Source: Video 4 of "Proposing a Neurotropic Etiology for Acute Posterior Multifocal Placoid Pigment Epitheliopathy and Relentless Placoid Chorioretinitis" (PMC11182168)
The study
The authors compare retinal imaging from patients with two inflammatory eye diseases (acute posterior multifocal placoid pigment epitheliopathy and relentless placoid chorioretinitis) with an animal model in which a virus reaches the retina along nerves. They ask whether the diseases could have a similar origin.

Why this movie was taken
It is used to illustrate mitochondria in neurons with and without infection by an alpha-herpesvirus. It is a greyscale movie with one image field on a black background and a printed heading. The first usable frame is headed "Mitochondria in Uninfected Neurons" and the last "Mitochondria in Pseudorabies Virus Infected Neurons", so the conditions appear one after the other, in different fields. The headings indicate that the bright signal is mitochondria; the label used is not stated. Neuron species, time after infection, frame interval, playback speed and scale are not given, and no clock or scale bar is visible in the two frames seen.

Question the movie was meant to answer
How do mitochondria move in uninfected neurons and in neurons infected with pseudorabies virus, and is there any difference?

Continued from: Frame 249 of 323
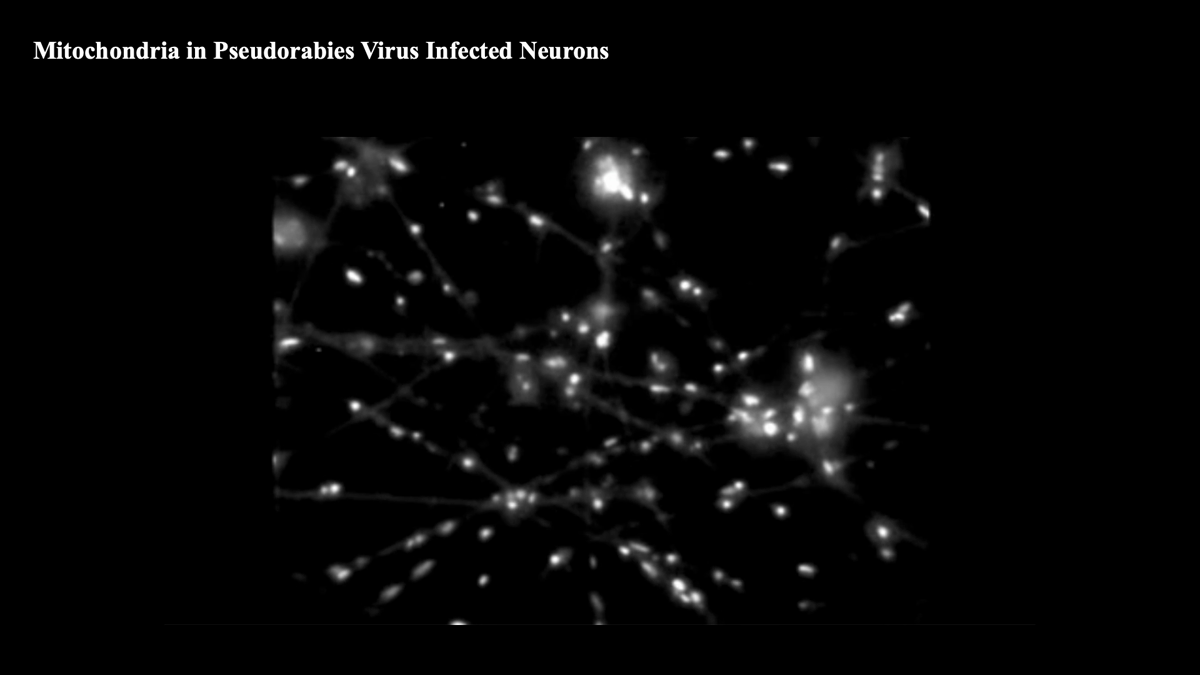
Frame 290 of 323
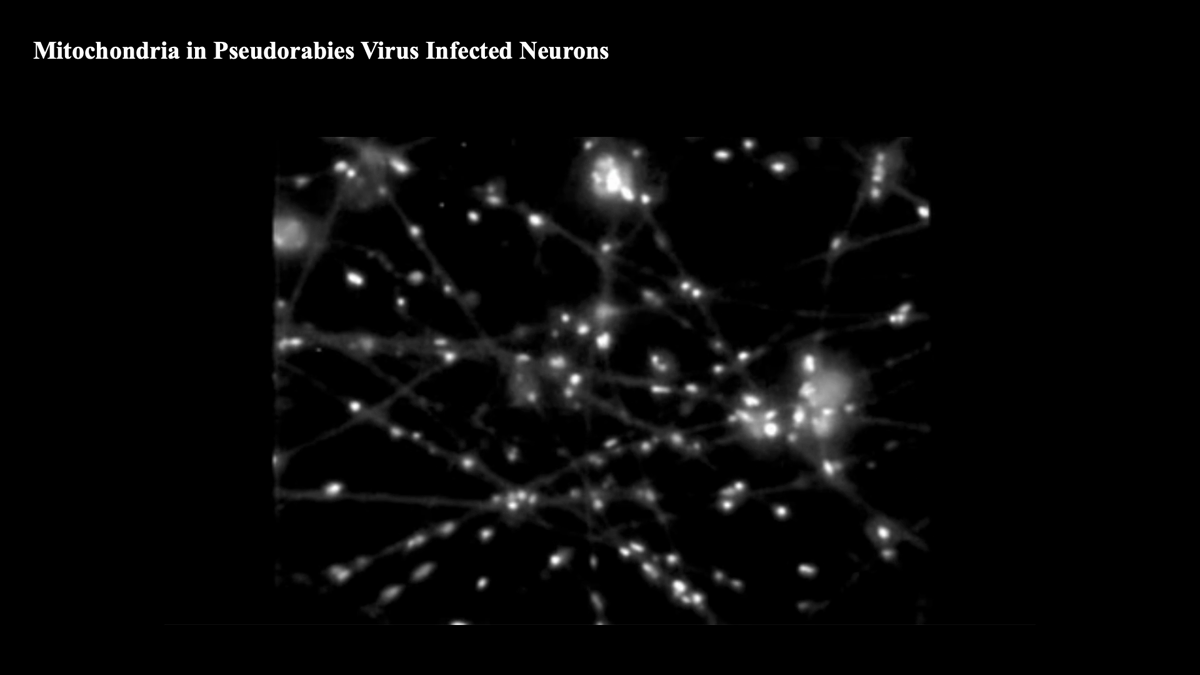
The infected neurons still hold their mitochondria almost stationary along neurites that remain continuous. A line of mitochondria can now be traced from the upper rounded body, through a close pair, toward the large body at right. Their neurite emerges too abruptly to be outgrowth and is probably clearer because the image has refined. More of the seemingly isolated mitochondria therefore sit on existing paths, yet none makes a sustained run. Gross axon breakage is an unlikely cause; motor release through calcium-sensing Miro, low ATP or invisible microtubule damage remain possible.

Small movements persist. The clearest is in a hazy swelling near the centre, where a mitochondrion shifts by about its own length to the swelling's edge around frame 273 and then stays, so at least one organelle could be displaced, by a motor or by loose drift. The pair on the lower left neurite is again a single body, so the earlier separation was probably jostling or overlap rather than lasting fission, though refusion cannot be excluded. Local motion without net travel would fit organelles detached from processive transport or tethered, but the unmatched time scales still limit the comparison with uninfected neurons.

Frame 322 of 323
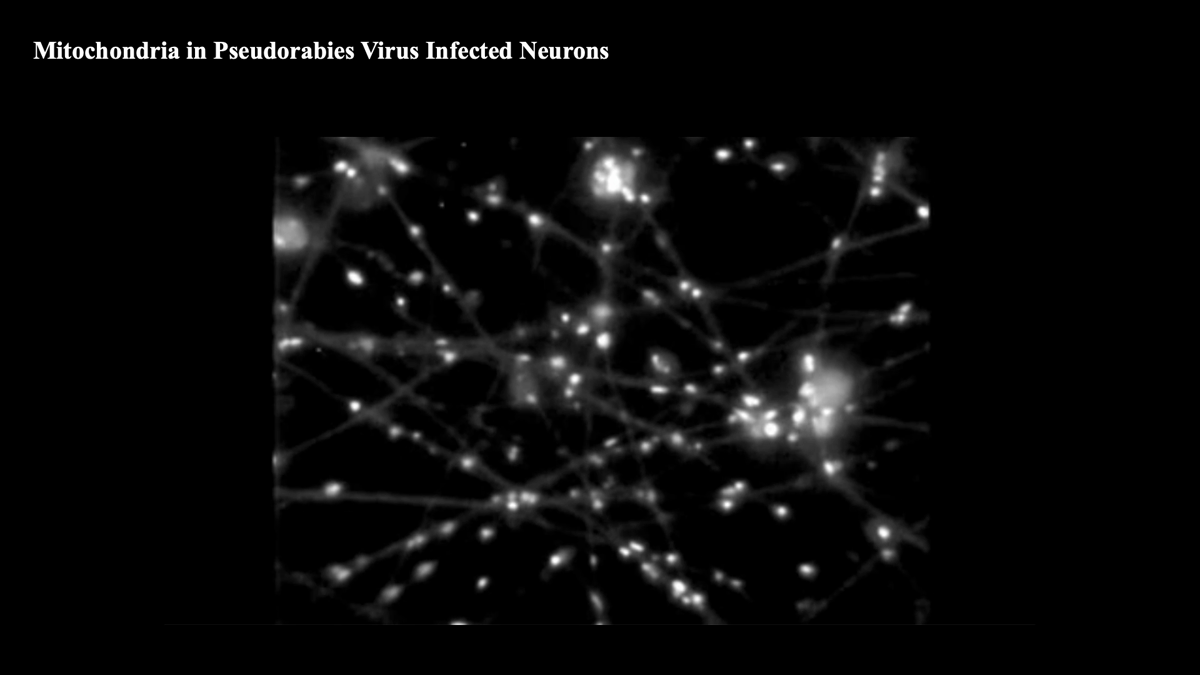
The infected neurons end the film with mitochondrial traffic still stalled, while the organelles keep jostling locally. The close pair below the upper rounded body, the rows at lower left and lower right and the group beside the large right-hand body all stay put. A thin neurite linking the close pair with a mitochondrion nearer the right edge becomes clearer, probably through image refinement, yet nothing travels along it. Within a small rounded swelling left of the large body, a bright curved mitochondrion shifts shape, which could be turning, bending or focus.

Across the film, uninfected axons combined long runs with docking, whereas infected ones show almost only stationary organelles; the few that shifted by about a body length lie inside rounded bodies or swellings, not along neurites. That supports lost long-range transport, probably calcium acting through Miro. In other work, pseudorabies virus made to overexpress calcium-insensitive Miro spread poorly, so arrest may help the virus (PMC3640521). This film cannot test cause or benefit, and its two recordings may differ in time scale.

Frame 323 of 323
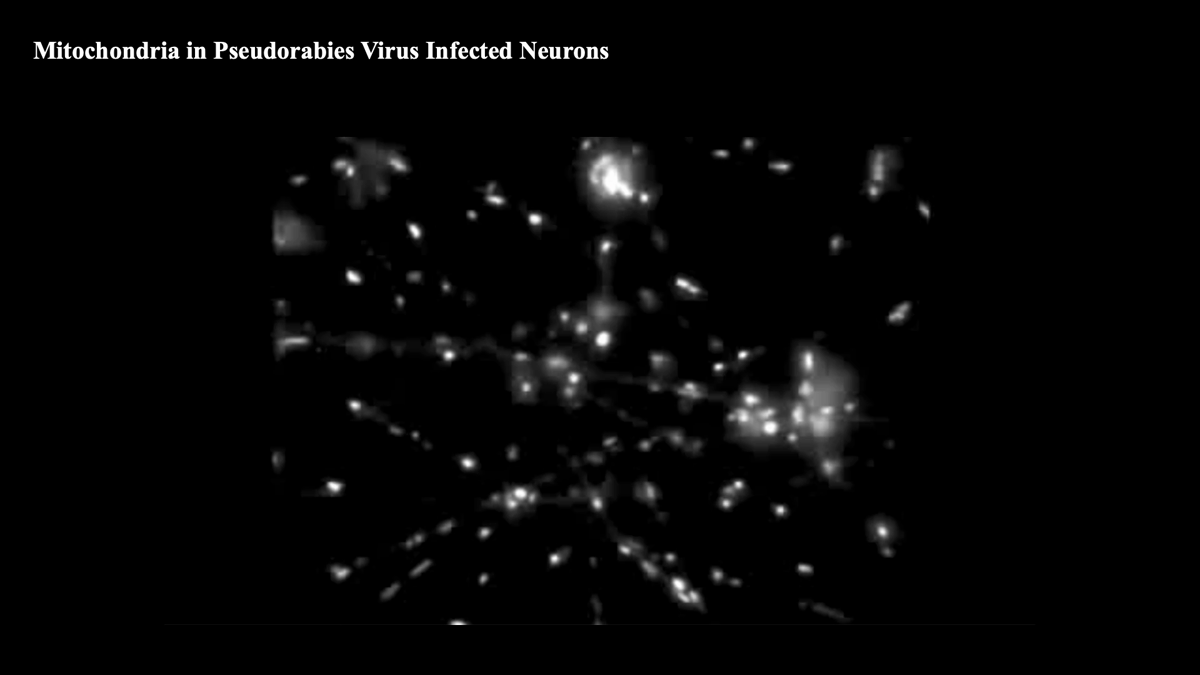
The infected neurons have not lost their neurites or reshaped many mitochondria in one step. The fine processes vanish together, the mitochondrion below the star-shaped body is elongated again, and the whole field matches the first clear infected image, so the film has jumped back to the start of the infected sequence, as the uninfected one did.

The jump allows a useful comparison of the beginning and end of the recording. In the uninfected culture, rods along the bundles took new places across such a step, but here the rows, clumps and isolated ovals keep almost the same positions, supporting little net transport in the infected neurons.

It also shows which mitochondria changed shape during the recording. The close pair below the upper rounded body is one elongated, two-lobed body here, the pair at the left edge is also one elongated body, and the lower left rods are slimmer. Rounding and division would fit calcium overload and Drp1 activity. Focus or overlapping mitochondria separating could look similar, and the slimmer rods may only reflect this coarser image.

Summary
Neurons supply distant neurites by moving some mitochondria and docking others. In other work, kinesin and dynein drive this traffic through Miro and TRAK, and anchors such as syntaphilin hold organelles in place. No clock is shown, so times are frame numbers.

In uninfected neurons (frames 1–150), mitochondria made long runs in both directions from the start, paused, regrouped and restarted. One rod climbed the descending bundle, passed through the central crossing and stopped against another rod by about frame 103; a third slid down from the bright junction (frames 84–93), stalled, then resumed downward near frame 140. Others stayed docked throughout, including one in a spindle-shaped swelling and a rod just beyond the central crossing that many runners passed. At frame 151 the sequence restarted, and frame 152 repeats frame 1.

The film then dissolved between two still images, uninfected to infected (frames 152–174), which say nothing about movement. From frame 176 to 322 the infected mitochondria stayed almost stationary along continuous neurites and in clumps, with only local jostling and shape change. Frame 323 returns to the start of the infected sequence. Calcium-sensing Miro could explain the arrest, but the film does not measure calcium.

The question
Largely answered for these two fields. Uninfected neurons combined stable docking with sustained two-way runs, stops and restarts. Infected neurons showed almost no net transport over a similar number of frames: 2 of 234 followed bodies moved more than about one body length, against 71 of 416 in the uninfected field, where the fastest runs were probably undercounted. Both infected exceptions lay inside rounded bodies or swellings, not along neurites. The jump to frame 323 agrees: rows, clumps and single mitochondria keep nearly the same places, whereas uninfected rods were rearranged across their own jump. The difference supports reduced motility after infection. Its true size and cause remain open, because there is one field per condition, the time scales may differ, time after infection is unknown, and culture density and neurite type are not matched.

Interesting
Some infected mitochondria round up or separate while stalled. The one below the star-shaped body shortens to a round spot between about frames 215 and 249, and a two-lobed body below the upper rounded body becomes two spots. This could mean calcium-driven swelling or Drp1 fission. Confidence is high for these examples, low for the cause and for a link to infection, since a similar check of the uninfected field also gave more bodies becoming rounder than longer. Test with calcium and matrix reporters, with and without Drp1 inhibition.

Infected mitochondria cluster where neurites converge and beside the large right-hand body. Arrest there could reflect local calcium or crowding, or the clusters may predate infection. Confidence is high that they persist, low on origin. Test by imaging the same neurons before and after infection.

Uninfected mitochondria stop in lines, then move on, as above the central crossing, while a rod docked beside the busiest path never leaves. This suggests reversible pausing distinct from firm anchoring. Confidence is high for the behaviours, low for the mechanism. Test with kymographs of single axons of known polarity, local calcium imaging and syntaphilin loss.

